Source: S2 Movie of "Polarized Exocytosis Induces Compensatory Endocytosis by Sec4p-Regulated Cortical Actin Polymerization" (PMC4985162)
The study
The authors use live imaging, binding assays and actin polymerization assays in budding yeast (Saccharomyces cerevisiae) to ask whether Sec4p, a Rab GTPase carried on exocytic vesicles, has any direct link to the machinery of endocytosis at cortical actin patches.

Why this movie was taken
It is one of a set pairing GFP-Sec4p with different actin patch proteins in wild-type cells. Green is GFP-Sec4p; red is Las17p-RFP, the yeast WASp homologue and an actin patch component. One cell, both channels overlaid. In these experiments the whole bud was first photobleached with a 405 nm laser so that newly arriving GFP-Sec4p particles could be followed; filming starts immediately afterwards. Medium-to-large budded cells were analysed; the bud is not labelled. Spinning-disc confocal. About 2 min in total, played at 5 frames/s; no clock or scale bar in the frames supplied. White circles and coloured arrowheads are the authors' annotations, not signal.

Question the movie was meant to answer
How do individual Sec4p and Las17p particles at the cell cortex relate to each other in position and time?

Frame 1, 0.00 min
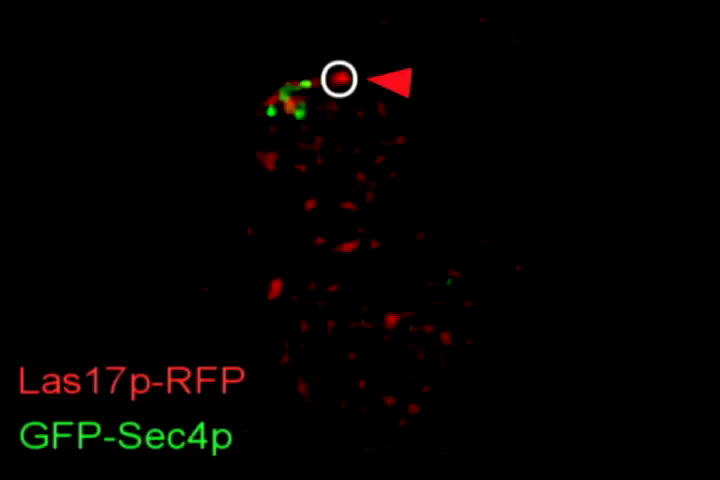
A budding yeast cell grows by sending secretory vesicles along actin cables, carried by the myosin Myo2p, to exocytic sites in the bud. Sec4p rides on these vesicles in its GTP-bound form and helps the exocyst tether them before fusion. Endocytosis works the same cortex in the opposite direction: Las17p joins the coat at an endocytic site and later stimulates Arp2/3 to build the branched actin that pulls the membrane inward, and in other studies each Las17p patch lasts roughly half a minute. The experiment asks whether Sec4p merely shares this cortex with Las17p or meets it at individual sites in a repeatable order.

At the start, Sec4p is strongly polarized, with several bright particles crowded at one end of the cell, probably the bud tip. Since the bud has just been bleached, these are either early arrivals or signal that survived. Las17p forms discrete patches over both halves of the cell, as expected for endocytic sites, and some lie among the Sec4p particles, with one spot showing both signals. That overlap could be simple crowding at this resolution. The circled Las17p patch, just beside the cluster, has no detectable Sec4p, so it offers an isolated site at which a later Sec4p arrival could be timed.

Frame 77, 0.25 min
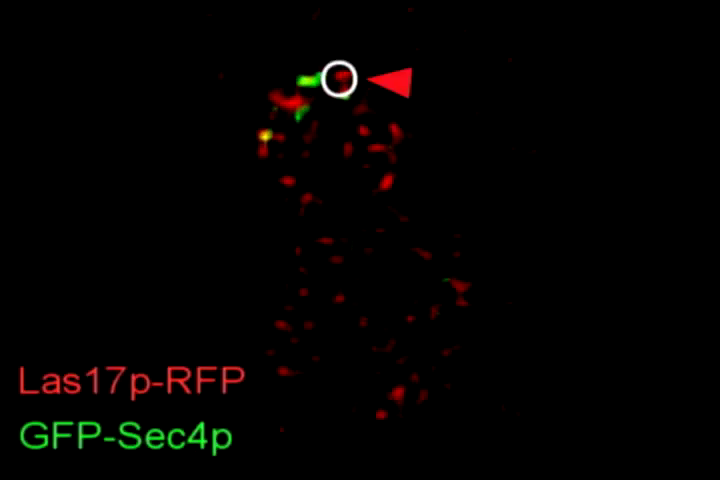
The circled endocytic site weakens and then partly recovers its Las17p, so it has not simply finished. Las17p stays bright there for about 5 s, falls to about a third by 0.17 min, and by the end is back to about half. A coat coming apart would not normally refill, so the dip is more likely fluctuation or a brief loss of focus, or a second patch is assembling beside the first. Sec4p is absent from the patch's centre while Las17p is bright. A trace of Sec4p appears inside the site only after the dip, then lies at its edge beside the recovering Las17p. This hints at Sec4p arriving late, but it is too faint and brief to establish an order.

In the neighbouring cluster, the overlap breaks into Las17p and Sec4p lying side by side, which favours crowding for much of that early coincidence. Farther down the bud flank, a few Sec4p specks precede a compact spot carrying both proteins, a stronger candidate for a meeting at one site. Sec4p remains concentrated at the bud end, consistent with continued polarized delivery.

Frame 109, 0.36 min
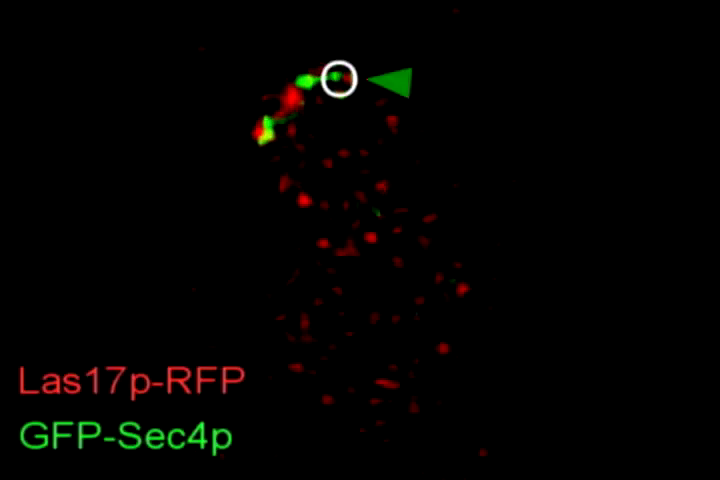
The circled site now goes through a handover from Las17p to Sec4p. Las17p is there first, a Sec4p particle overlaps it from about 0.30 to 0.34 min, and by the end Sec4p forms a compact spot while Las17p survives only as a weaker remnant beside it.

This order fits a vesicle reaching an endocytic site that had already held Las17p for many seconds, perhaps captured by patch proteins as Las17p comes off. Alternatively, Sec4p could have spread from the adjacent cluster, to which a thin Sec4p link appears as the overlap ends, and two neighbours at this resolution could mimic contact.

The flank site supports a meeting but not a full handover: its once-compact mixed spot becomes a larger Sec4p particle, still partly overlapping Las17p and flanked by it. Most Las17p patches elsewhere acquire no visible Sec4p, so any pairing is confined to where vesicles are delivered.

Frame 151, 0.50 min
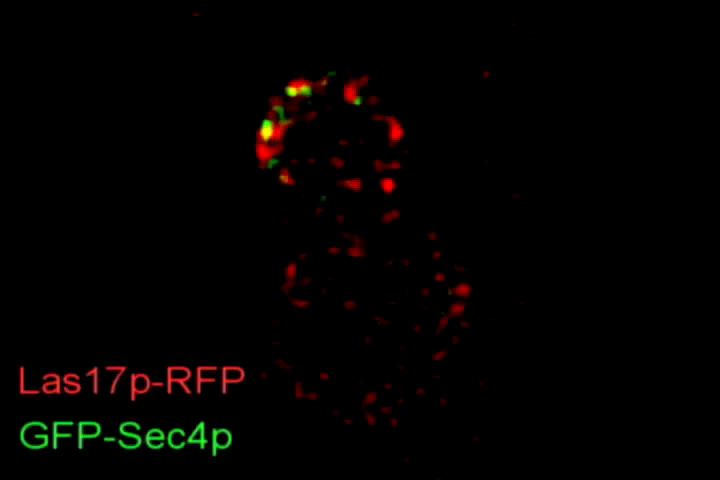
The circled site completes its sequence: Las17p leaves first, and Sec4p outlasts it by several seconds before leaving too. The Las17p remnant is gone from the site within 2–3 s, while Sec4p dims but persists until about 0.45 min, then almost vanishes. Neighbouring Sec4p particles stay bright, so general bleaching is not the cause. The vesicle may have fused and Sec4p been released after GTP hydrolysis, but departure from focus would look the same. The link to the cluster disappears while the spot persists, which weakens the idea that it was merely an extension of that cluster.

In that cluster, a Sec4p particle lying beside a Las17p patch comes to overlap it over about 5 s, then partly separates, so contact alone does not guarantee a handover. Sec4p at the flank site still overlaps Las17p, without resolving.

Endocytic sites are also brightening on the opposite bud flank, mostly without Sec4p. A newly bright Las17p patch near the former circled site has a Sec4p speck at its edge, a possible new encounter.

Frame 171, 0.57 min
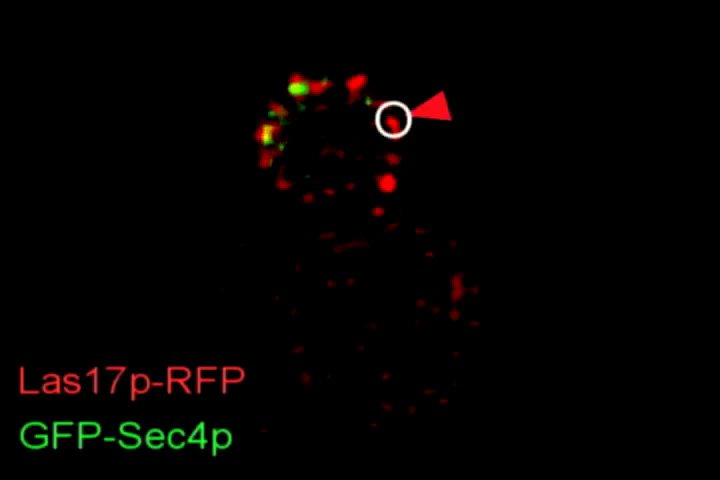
A second endocytic site is now in its Las17p-only phase, on the bud flank opposite the Sec4p-rich side. Its elongated Las17p patch was already bright at the last note and persists through these 4 s without detectable Sec4p, so if the first site's order holds, a vesicle should join it later. Being away from the crowded cluster, it is a cleaner test than the first site.

A small Sec4p particle lies between this site and the Las17p patch nearer the bud tip. It touched that patch's edge earlier and is now clearly separate from it, which weakens the encounter I suggested there. It may be a vesicle moving along the cortex, but a different particle appearing nearby would look the same.

In the cluster, a two-lobed Sec4p signal becomes one compact spot with Las17p around it, either through regrouping or a focus change. Sec4p at the first flank site still overlaps Las17p, so that contact remains unresolved.

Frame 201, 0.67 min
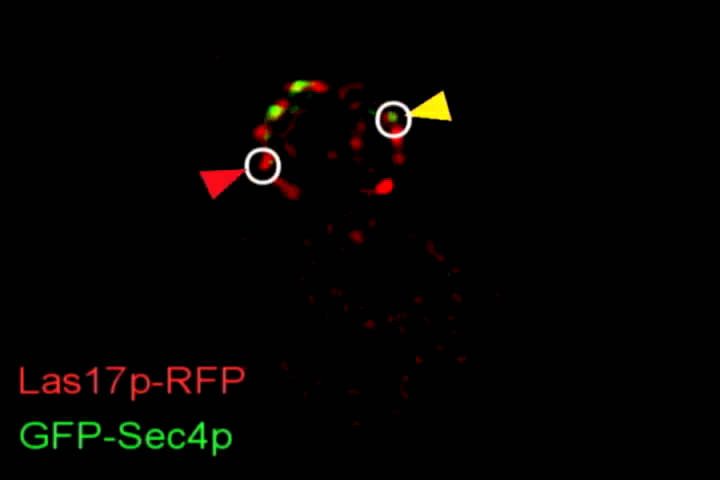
The second endocytic site now resembles the first site's order: Las17p first, then Sec4p. The elongated Las17p patch stays bright for about 3 s, then separates into two lobes. The lobe toward the tip dims as Sec4p appears within it, and about 2 s later Sec4p dominates a compact spot there with only weak Las17p, while the lobe toward the neck stays bright. A little Sec4p shows at the site's edge just before this, so a vesicle probably moved in along the cortex, though arrival from another focal plane is possible. Repetition away from the cluster makes chance crowding less likely. However, the Las17p at the site as a whole does not fall, so the vesicle may have met one end of a double patch, or come to lie beside a patch that simply persisted.

The order is not universal. At the first flank site Sec4p fades while Las17p remains, so that contact ends the other way, perhaps because the vesicle left or fused without engaging the patch. The Las17p patch nearer the bud tip dims without acquiring visible Sec4p.

The newly circled Las17p site lower on the Sec4p-rich flank already has a Sec4p speck at its inner edge, making it a less clean starting point.

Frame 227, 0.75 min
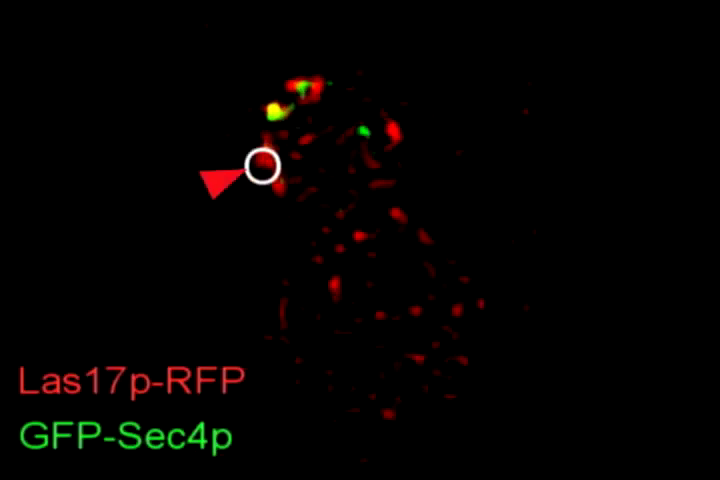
At the second endocytic site Sec4p outlasts the Las17p it overlapped: Sec4p stays as a compact spot for about 3 s as the last Las17p in it fades, then dims and is lost by the end. That fits a vesicle that stops at the membrane and then fuses and releases Sec4p. In other work vesicles stay tethered about 5 s before fusing (PMC9671497), close to what is seen here, though departure from focus would look the same. The Las17p directly alongside persists. It may be a separate site, or the surviving half of the original elongated patch, in which case only part of that patch handed over. A new Sec4p particle brightens farther from that flank; it first shows while the old spot is still faintly visible, so it is probably another vesicle.

At the third, lower-flank site, the Sec4p speck fades and Las17p remains alone, making it a cleaner starting point than I judged.

Nearer the tip, Las17p increases within an already bright Sec4p particle. Either a patch is assembling where vesicles already sit, or neighbours are overlapping; Las17p-first is not visible there.

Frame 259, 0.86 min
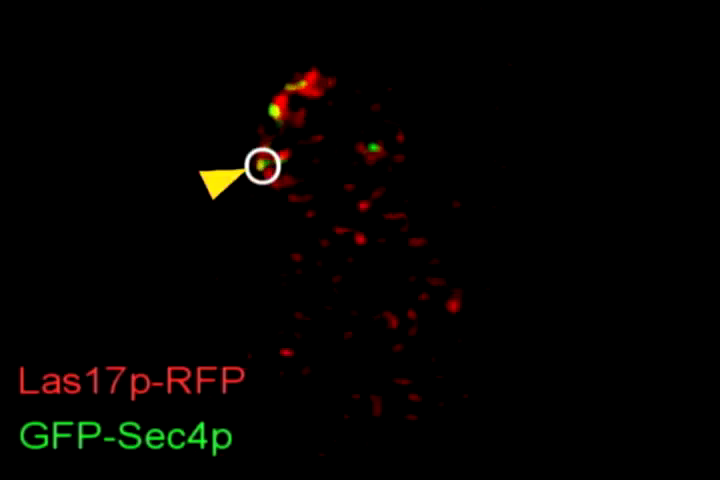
The third endocytic site repeats the opening of the first two: Las17p first, then Sec4p. Las17p stands alone for about 3 s, a trace of Sec4p appears at its inner side, and about 1 s later Sec4p overlaps a compact spot that lasts to the end. Las17p does not fall as Sec4p comes in; it is slightly stronger at first and only begins to ease at the end. So the vesicle meets a patch that still holds nearly all its Las17p, rather than one already coming apart, and no handover has yet occurred.

On the opposite flank, the isolated Sec4p particle dims, then Sec4p brightens against a weak Las17p patch nearby that was already visible. The vesicle may have moved there, or another arrived. The Las17p patch beside the old second site fades without visible Sec4p, so a meeting is not required for every patch to turn over.

Nearer the tip, Las17p and Sec4p, once strongly overlapping, partly separate with Sec4p still present, so that contact remains ambiguous.

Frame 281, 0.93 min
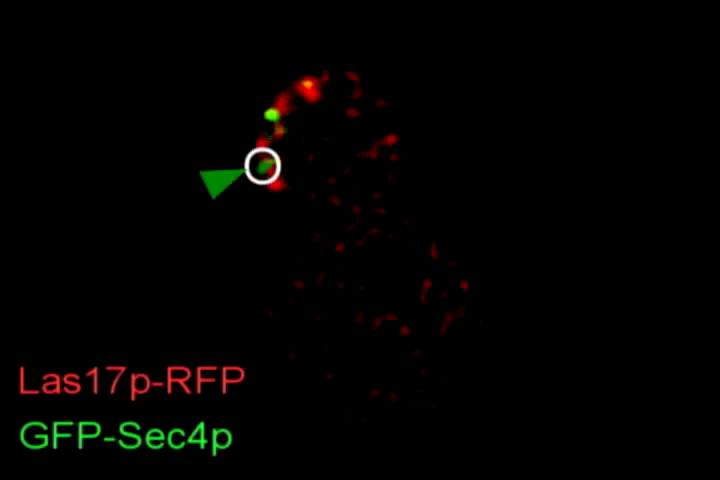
The third endocytic site moves from shared Las17p and Sec4p to mainly Sec4p, so all three circled sites now show the same order. The two proteins overlap for about 3 s more, then within about a second Las17p drops out of the spot and a dimmer Sec4p particle remains. This fits a vesicle staying at the membrane after the coat comes apart. The Las17p patch just below stays bright, so loss of focus alone is an unlikely cause, although faint Las17p still touches the Sec4p particle's edge.

On the opposite flank, the Sec4p particle beside weak Las17p persists for most of the interval, then disappears while Las17p remains nearby. That encounter shows no handover; the vesicle may have fused or left focus.

Toward the tip, the Sec4p streak shrinks to a small spot within a bright Las17p patch, so this contact does not show Sec4p outlasting Las17p. The neighbouring bright Sec4p particle persists at the edge of its Las17p patch, with less overlap.

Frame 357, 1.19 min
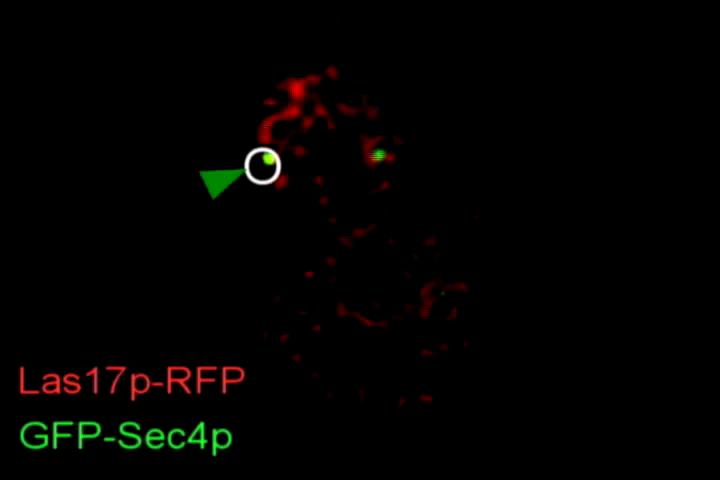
An uncircled Las17p patch on the opposite flank now meets Sec4p after being bright alone. Sec4p appears at its edge about 3 s later, and over the next 5 s Sec4p becomes a bright particle as Las17p weakens. Las17p then overlaps it again and remains around it at the end, so this is a Las17p-first meeting without a handover so far.

The third site still holds Sec4p, about 16 s after Las17p dropped out, longer than at the first two. Its dim spot brightens about twofold just after a Sec4p streak forms along the adjacent flank, and now lies slightly closer to the tip, so a second vesicle has probably joined it. In other work a single vesicle stays tethered only about 5 s, and several can use one spot in turn (PMC9671497). Las17p overlaps it again late in the interval, perhaps from a new or neighbouring patch.

Toward the tip, Sec4p first enlarges over Las17p, then breaks into faint specks and disappears within about 3–4 s while Las17p persists. Since Sec4p stays bright at the circled site, bleaching is an unlikely cause; those vesicles probably fused or dispersed. In crowded regions, Sec4p need not outlast Las17p.

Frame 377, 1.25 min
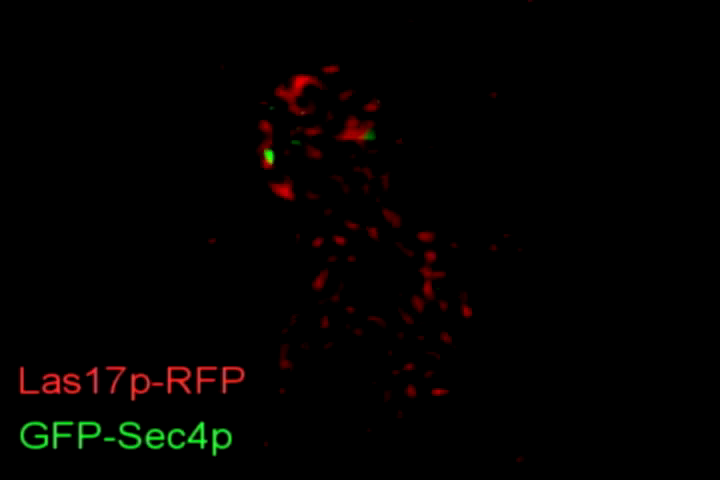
The uncircled encounter on the opposite flank does not become a handover: Sec4p fades there while Las17p remains. Over about 3 s the Sec4p particle shrinks to a trace beside a persistent, weaker Las17p patch. The vesicle may have fused, or moved out of focus, before the patch turned over. Sec4p at the third site stays bright meanwhile, so bleaching is unlikely.

At that third site, Sec4p stays almost in place, now about 20 s after Las17p first dropped out, and Las17p lies below and around it. A new patch may be assembling beside a lingering or replacement vesicle, or neighbours may overlap.

Nearer the tip, a large Las17p patch with weak Sec4p at its edge is present at the very end. It lies well away from the fading particle, so the two cannot be linked. Las17p spots also brighten in the mother, but those faint spots come and go within a few seconds throughout, too quickly for endocytic sites that keep Las17p for about 30 s (PMC10011730). Many are therefore probably out-of-focus patches or noise rather than sites assembling together.

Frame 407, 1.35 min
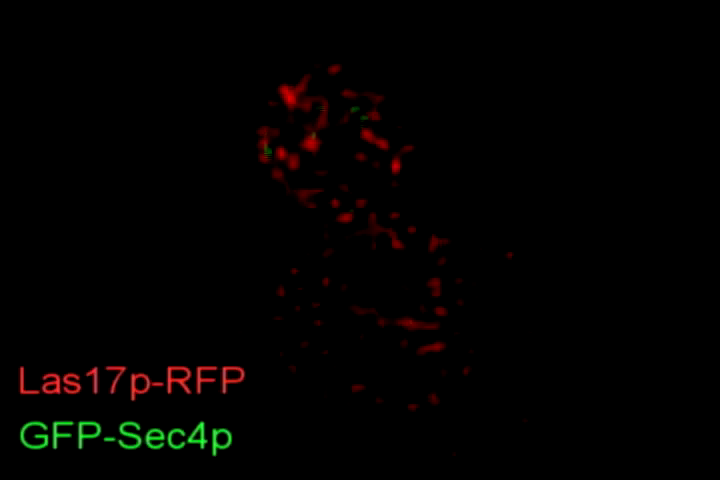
At the third endocytic site Sec4p meets Las17p again and then drops sharply while Las17p remains, so this late phase does not repeat the circled order. Las17p first lies at the edges of the bright Sec4p particle, then overlaps it almost completely from about 1.29 to 1.32 min. By 1.34 min only faint Sec4p is left, slightly closer to the tip and with Las17p on either side. Probably a new or neighbouring patch met the lingering or replacement vesicle, which then fused, lost its Sec4p or left focus. The weak remainder need not be the same vesicle.

Toward the tip, Sec4p nearly vanishes from the large Las17p patch, returns overlapping an elongated Las17p cluster, and ends as two weak specks mostly beside Las17p. These need not be the same vesicle, and no handover is visible.

Las17p patches in the bud change more from one image to the next here than in most of the movie. Independent endocytic sites would not turn over in unison, so the focal plane may be moving within the bud, which makes the Sec4p loss less certain.

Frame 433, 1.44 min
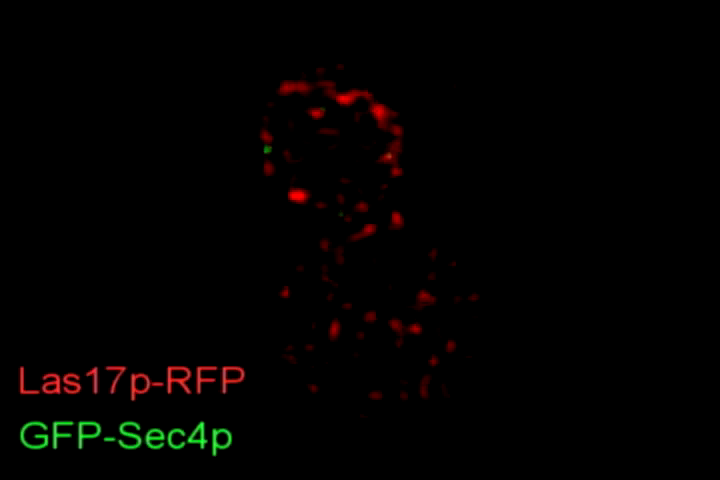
Sec4p recovers partly beside the third endocytic site. Its faint signal strengthens over about 3–4 s to a compact particle at 1.39 min, about half as bright as the earlier one, then declines again. Las17p rises and falls with it, overlapping Sec4p most at the peak and then thinning over 2–3 s to leave Sec4p between two patches. That end resembles the circled order, but with Las17p so close on both sides it may simply be neighbours separating. Las17p now mostly outlines the bud cortex, as expected if the focal plane moved toward mid-bud, so the recovery could be a return to focus as easily as a new vesicle.

Lower on the same flank, toward the neck, a Las17p patch strengthens steadily, about fivefold, without visible Sec4p. It is probably an endocytic site maturing, though drifting focus could add to the rise.

The two Sec4p specks near the tip fade within 2–3 s, too faint to say whether they fused. A faint Sec4p trace appears within Las17p on the opposite flank only at the end, too late to order.

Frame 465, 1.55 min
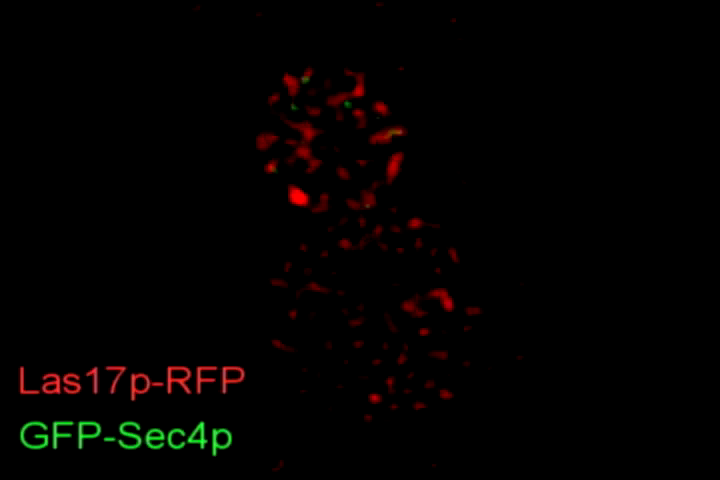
Sec4p now meets Las17p at a tip site on the side away from the third site, but this encounter does not become a handover. Las17p was already there without visible Sec4p. Sec4p then overlaps it for about 3 s, strengthening and weakening at one position, and is lost while Las17p stays. As it fades, another Sec4p speck appears about one particle's width away, beside the Las17p. A vesicle may have docked briefly at an existing patch and fused or left, and the speck is more likely a second vesicle than the first one coming away, although a short jump cannot be excluded.

Sec4p at the third site fades over about 2–3 s and is gone by 1.48 min. The overlapping Las17p had already thinned, but with neighbours on both sides and a possible change of focus, this shows neither fusion nor completion of the order. Sec4p now marks several weak, scattered spots in the bud, some beside Las17p and one within an elongated patch on the opposite flank, all too new to order.

The Las17p patch near the neck reaches a plateau and stays bright without visible Sec4p, so an endocytic site can hold Las17p for many seconds without a detectable vesicle.

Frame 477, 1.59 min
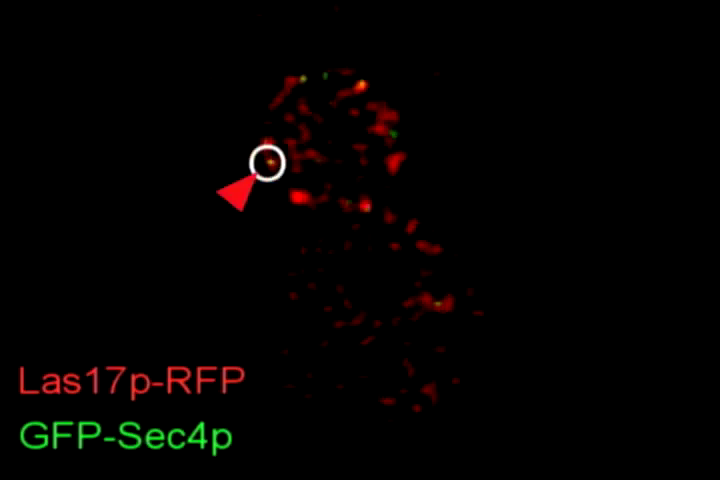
A newly circled endocytic site, on the third site's flank just above the persistent patch near the neck, is in its Las17p phase and briefly shows Sec4p. Las17p dominates, with a trace of Sec4p already at its edge, so the Las17p-only phase is not clean at the start. Las17p does not fall over this interval; at the end it is slightly stronger, and a small Sec4p spot overlaps it. A vesicle may be passing or just arriving at a patch that is still being built, but the overlap is new and weaker than the Las17p around it, so it cannot yet be called a shared phase.

At the same moment, Sec4p within the elongated patch on the opposite flank gives way to a speck beside Las17p, and strong overlap appears at a tip patch. Neither can be ordered, because each changes between one image and the next. The persistent patch near the neck still lacks Sec4p.

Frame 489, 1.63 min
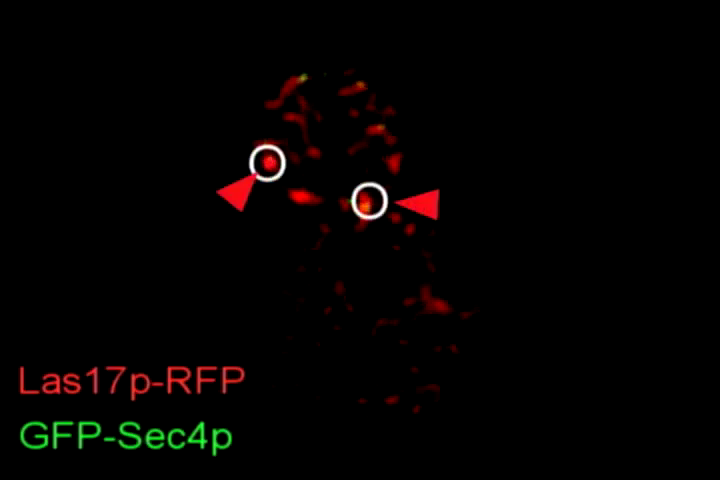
The circled endocytic site on the third site's flank assembles Las17p. Within about a second its weak mixed spot becomes a bright, compact Las17p patch, about twice as strong, and it is still gaining at the end with almost no Sec4p. Most other patches hold steady during this switch, so a whole-cell focus shift is unlikely. The first Sec4p particle was probably a brief visitor or a neighbour, which leaves a cleaner starting point for a later arrival.

A second circled site, on the opposite side of the bud near the neck, has bright Las17p with Sec4p already at its edge and in a speck alongside. By the end Sec4p overlaps part of the patch more strongly, as if a vesicle were engaging it, while Las17p there is still rising. The overlapping tip patch dims in both proteins at the same time, so the gain at this site is local. The persistent neck patch still lacks Sec4p.

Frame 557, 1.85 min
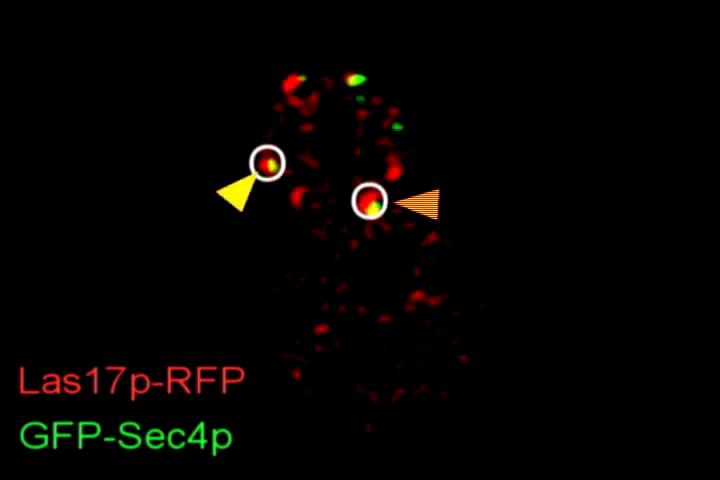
The fourth circled endocytic site, on the third site's flank, now enters a real shared phase. Las17p is alone first, then Sec4p appears within the patch at about 1.64 min and within 2 s forms a compact spot that stays for about 11 s. Las17p keeps rising by about a quarter until about 1.79 min, so the vesicle joins a patch that is still building rather than one coming apart. Sec4p settles on the patch's inner side while Las17p remains outward. This fits a vesicle held at a site whose Las17p stays near the plasma membrane, though the offset is close to the resolution limit. There is no handover yet.

At the fifth circled site, Sec4p overlaps for about 7 s, shifting from the neck-facing side across to the inner edge, fades almost completely while Las17p persists, then returns brightly at the neck-facing side near the end. The return is probably a second vesicle. Las17p brightens there too, but the fourth site does not, so a general refocusing is unlikely.

At the tip, Sec4p builds over about 7 s from faint specks beside weak Las17p into a bright particle, and Las17p strengthens only afterwards, consistent with continued polarized delivery. The persistent neck patch still lacks Sec4p, so contact remains selective.

